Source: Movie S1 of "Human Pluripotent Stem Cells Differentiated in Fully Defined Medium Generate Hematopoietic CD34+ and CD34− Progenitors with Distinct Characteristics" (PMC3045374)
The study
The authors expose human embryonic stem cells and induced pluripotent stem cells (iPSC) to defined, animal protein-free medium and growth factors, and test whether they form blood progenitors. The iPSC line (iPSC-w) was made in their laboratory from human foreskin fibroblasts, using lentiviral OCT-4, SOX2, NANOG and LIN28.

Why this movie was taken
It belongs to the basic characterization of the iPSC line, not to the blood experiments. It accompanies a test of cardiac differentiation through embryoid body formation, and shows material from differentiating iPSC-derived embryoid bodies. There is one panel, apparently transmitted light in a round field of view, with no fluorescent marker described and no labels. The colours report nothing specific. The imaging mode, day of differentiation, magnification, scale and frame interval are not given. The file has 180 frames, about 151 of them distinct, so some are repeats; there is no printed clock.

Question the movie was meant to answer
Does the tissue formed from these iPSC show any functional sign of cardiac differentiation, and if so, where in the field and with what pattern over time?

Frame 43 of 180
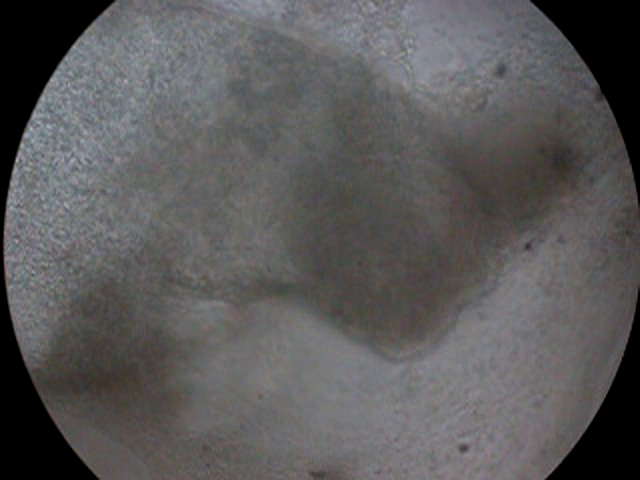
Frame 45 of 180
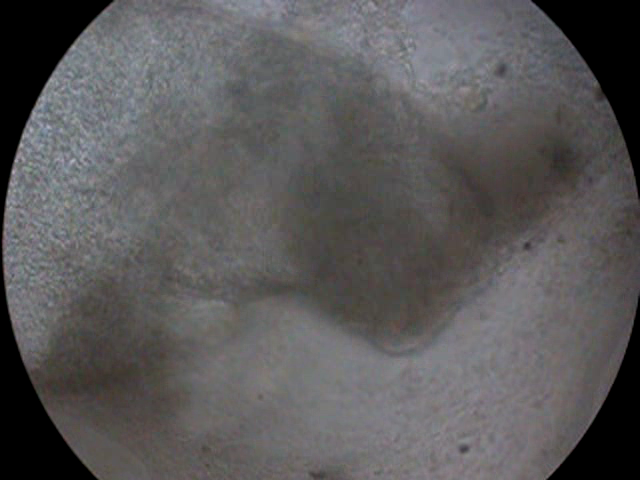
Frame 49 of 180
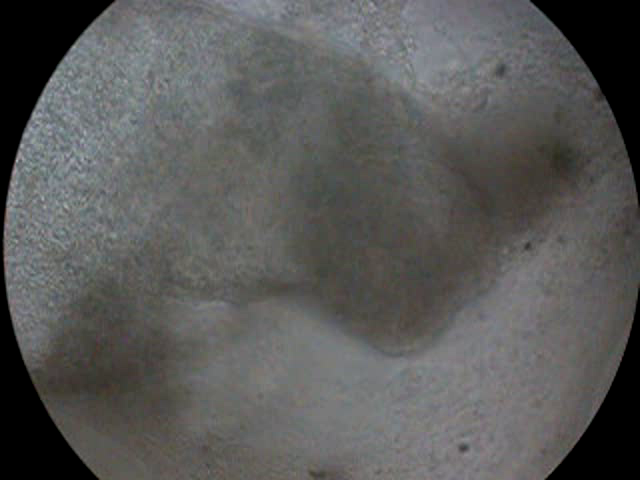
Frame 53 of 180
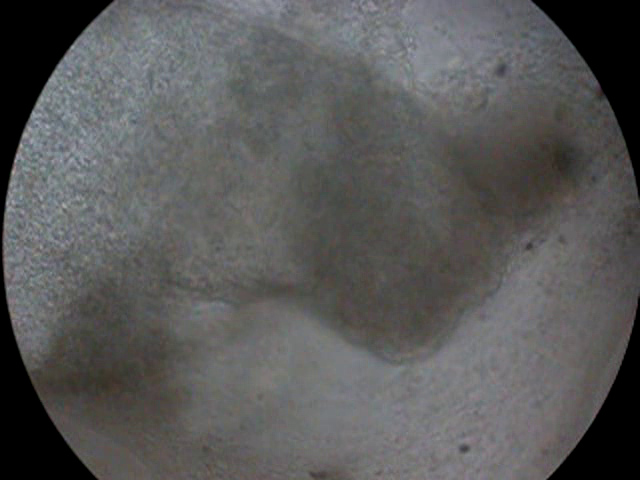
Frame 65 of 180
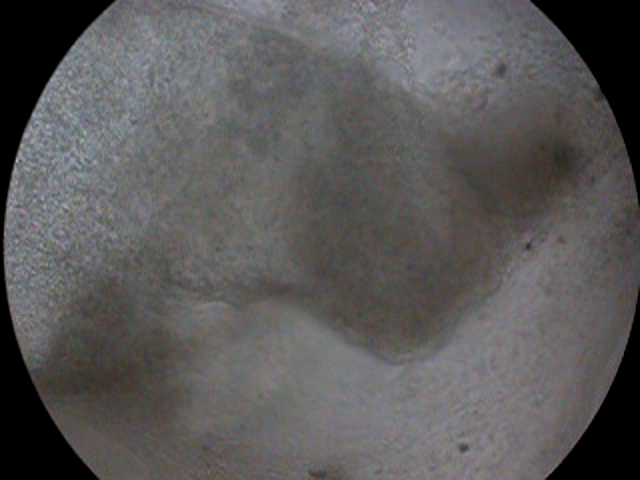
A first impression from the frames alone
Three discrete, nearly identical spontaneous contractions at nearly even intervals. Seen: the tissue shortens and recovers three times, with onsets near frames 43, 95-97 and 151, while specks far from the mass stay still. The same parts move each time, the tip travels almost the same distance, and no smaller beat appears in the pauses. Established: coupled cardiomyocytes in embryoid bodies beat spontaneously, with gap junctions recruiting the patch. Inference: the fixed amplitude suits an all-or-none beat driven by one dominant pacemaker-like group. This answers the functional question, but two intervals cannot establish regularity and movement alone does not prove cardiac identity.

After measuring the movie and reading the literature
Clump of stem-cell tissue beats three times
In one movie, one clump grown from reprogrammed human skin cells visibly squeezes and relaxes three times in much the same way, which the authors already describe as a beating heart-muscle cluster.

What cannot be tested comes first. This movie has no clock, stain, voltage or calcium signal, so cell identity, coupling, rate and pacemaker origin stay inferences. There is one tissue, one movie and three beats.

The observation holds: 3 of 3 contractions are present, and no others were seen. The free tip is drawn in by 10.3, 10.5 and 9.8 pixels, with a resting scatter of 0.4. The mass truly shortens: mean divergence is -0.090, -0.107 and -0.091, while eight rest-versus-rest comparisons lie between -0.004 and +0.009. Half-rise falls at frames 43.7, 96.4 and 150.7, intervals of 52.7 and 54.4. Two intervals cannot establish regularity. In 52 pause frames the mass never moved more than 0.38 pixels, against 6.3-7.1 in beats. Artificial beats of 20% size were always detectable, 10% mostly, 5% not.

Several measurements narrow the claim. Comparing single peak frames, beats 1 and 3 are 0.89 of beat 2, and the method can resolve such a gap, so 'nearly identical' means within about 11%. Two margin windows gave more variable values, 11.7-15.4 and 9.4-11.5 pixels, probably by slipping along the edge. Far specks stay within their wander, but tissue and specks nearer the mass are moved. The lower-left dark mass shows no detectable beat.

Artefacts do not explain it. The brightness step is at frame 5, no beat is a copy of another, and the far specks hold still.

Beating cardiomyocytes are about 93% likely. GATA4, Nkx2.5 and Mef2c rise in the same line by day 4-6 (Fig S1E), though not shown in this patch. Smooth muscle, at about 5%, is the main rival.

The reader's step to an all-or-none beat under one dominant pacemaker is untested, and I put it at about 40%. Equal beats under constant conditions would look the same if graded. The interior leads the tip, and the tip leads the upper-left tissue, in 3 of 3 beats, but by less than one sampling step, and passive pulling would do this too. Clusters of human ES cardiomyocytes are reported to settle on slower rhythms than most of their single cells, which argues against a simple fastest-cell driver (PMC8178324).

The paper already calls this a 'Beating cardiomyocyte cluster'. All its figures and its table were opened; only Fig S1 concerns this experiment and none plots the beats. Spontaneous beating of iPSC embryoid bodies is routine, e.g. 351 of 480 in PMC4710702. The finding is real, ordinary and already in print.

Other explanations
1. Camera, stage or focus shift: excluded for the main movement, under 1%. Far specks stay within wander while the mass shortens. The still illumination rim does not test stage movement, and I no longer use it for that.
2. Spliced or repeated copies of one beat: about 1%. The lowest difference between non-adjacent frames is 1.75 grey levels, versus 0-0.5 for true duplicates, and the three beats were sampled at different phases.
3. Exposure or compression artefact: under 1%. The brightness step is at frame 5 only; rest-versus-rest pairs give no shortening.
4. Smooth muscle or other contractile cells: about 5%. Rhythmic gut-muscle cultures exist (PMC5931477, passages opened). The tip being displaced for only about 12% of the cycle and the cardiac transcripts favour heart muscle, but without a clock the twitch speed is unknown.
5. Imposed pacing or disturbance: about 1%. None is described; three beats cannot exclude it.
6. Alternative to the pacemaker detail: graded contraction, several starting sites or a shared cluster rhythm, about 60% together; not separable here.

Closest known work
Nearest: PMC3045374 (source; opened, passages and all figures): same movie, same conclusion; only the measurements are added here.
Nearest independent: PMC4710702 (opened, passages): 351 of 480 human iPSC embryoid bodies beat spontaneously, 0.24 Hz and steady over 4 weeks. Same phenomenon; other cell line and method.
PMC3984432 (opened, passages): displacement analysis of 13 iPSC cardiomyocytes, 12-66 beats/min, long relaxed phases (0.37-3.9 s). Same kind of measurement, single cells not a cluster.
PMC8178324 (opened, passages): video beat intervals of 27 human ES cardiomyocyte clusters, mean 1.57 s; synchronised rhythm slower than most single cells. Bears on, and weakens, the dominant fast pacemaker idea.
PMC6773847 (opened, passages): interval variability of human ESC/iPSC cardiomyocytes by electrode array.
PMC5931477 (opened, passages): periodically contracting gut muscle cultures, the rival cell type. PMC6131399: abstract only.
Left as new: nothing of biological substance, only numbers for this one recording.

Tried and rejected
Rejected: camera movement, splicing, exposure.
Corrected on checking: my first draft said there was no consistent regional order. A check shows interior before tip before upper-left tissue in 3 of 3 beats on the rise, below the sampling limit. On the fall the order is not consistent. My first draft also used the still rim as evidence against stage movement, which it cannot give.
Small-beat searches: injected-beat control and region-by-region search of 52 pause frames found none at 20% or more in the mass. Outside the mass the search is weaker (lobe noise 1.0 px against beats of 2.4-3.4 px).
Failed runs: a check (window at image edge), redone as; a check gave no output, redone lighter as checks.
The template score in a check saturates at about 0.3 for a full beat, so it was used only to detect small beats, never to compare sizes.
No beat rate was calculated, because no frame rate is available.

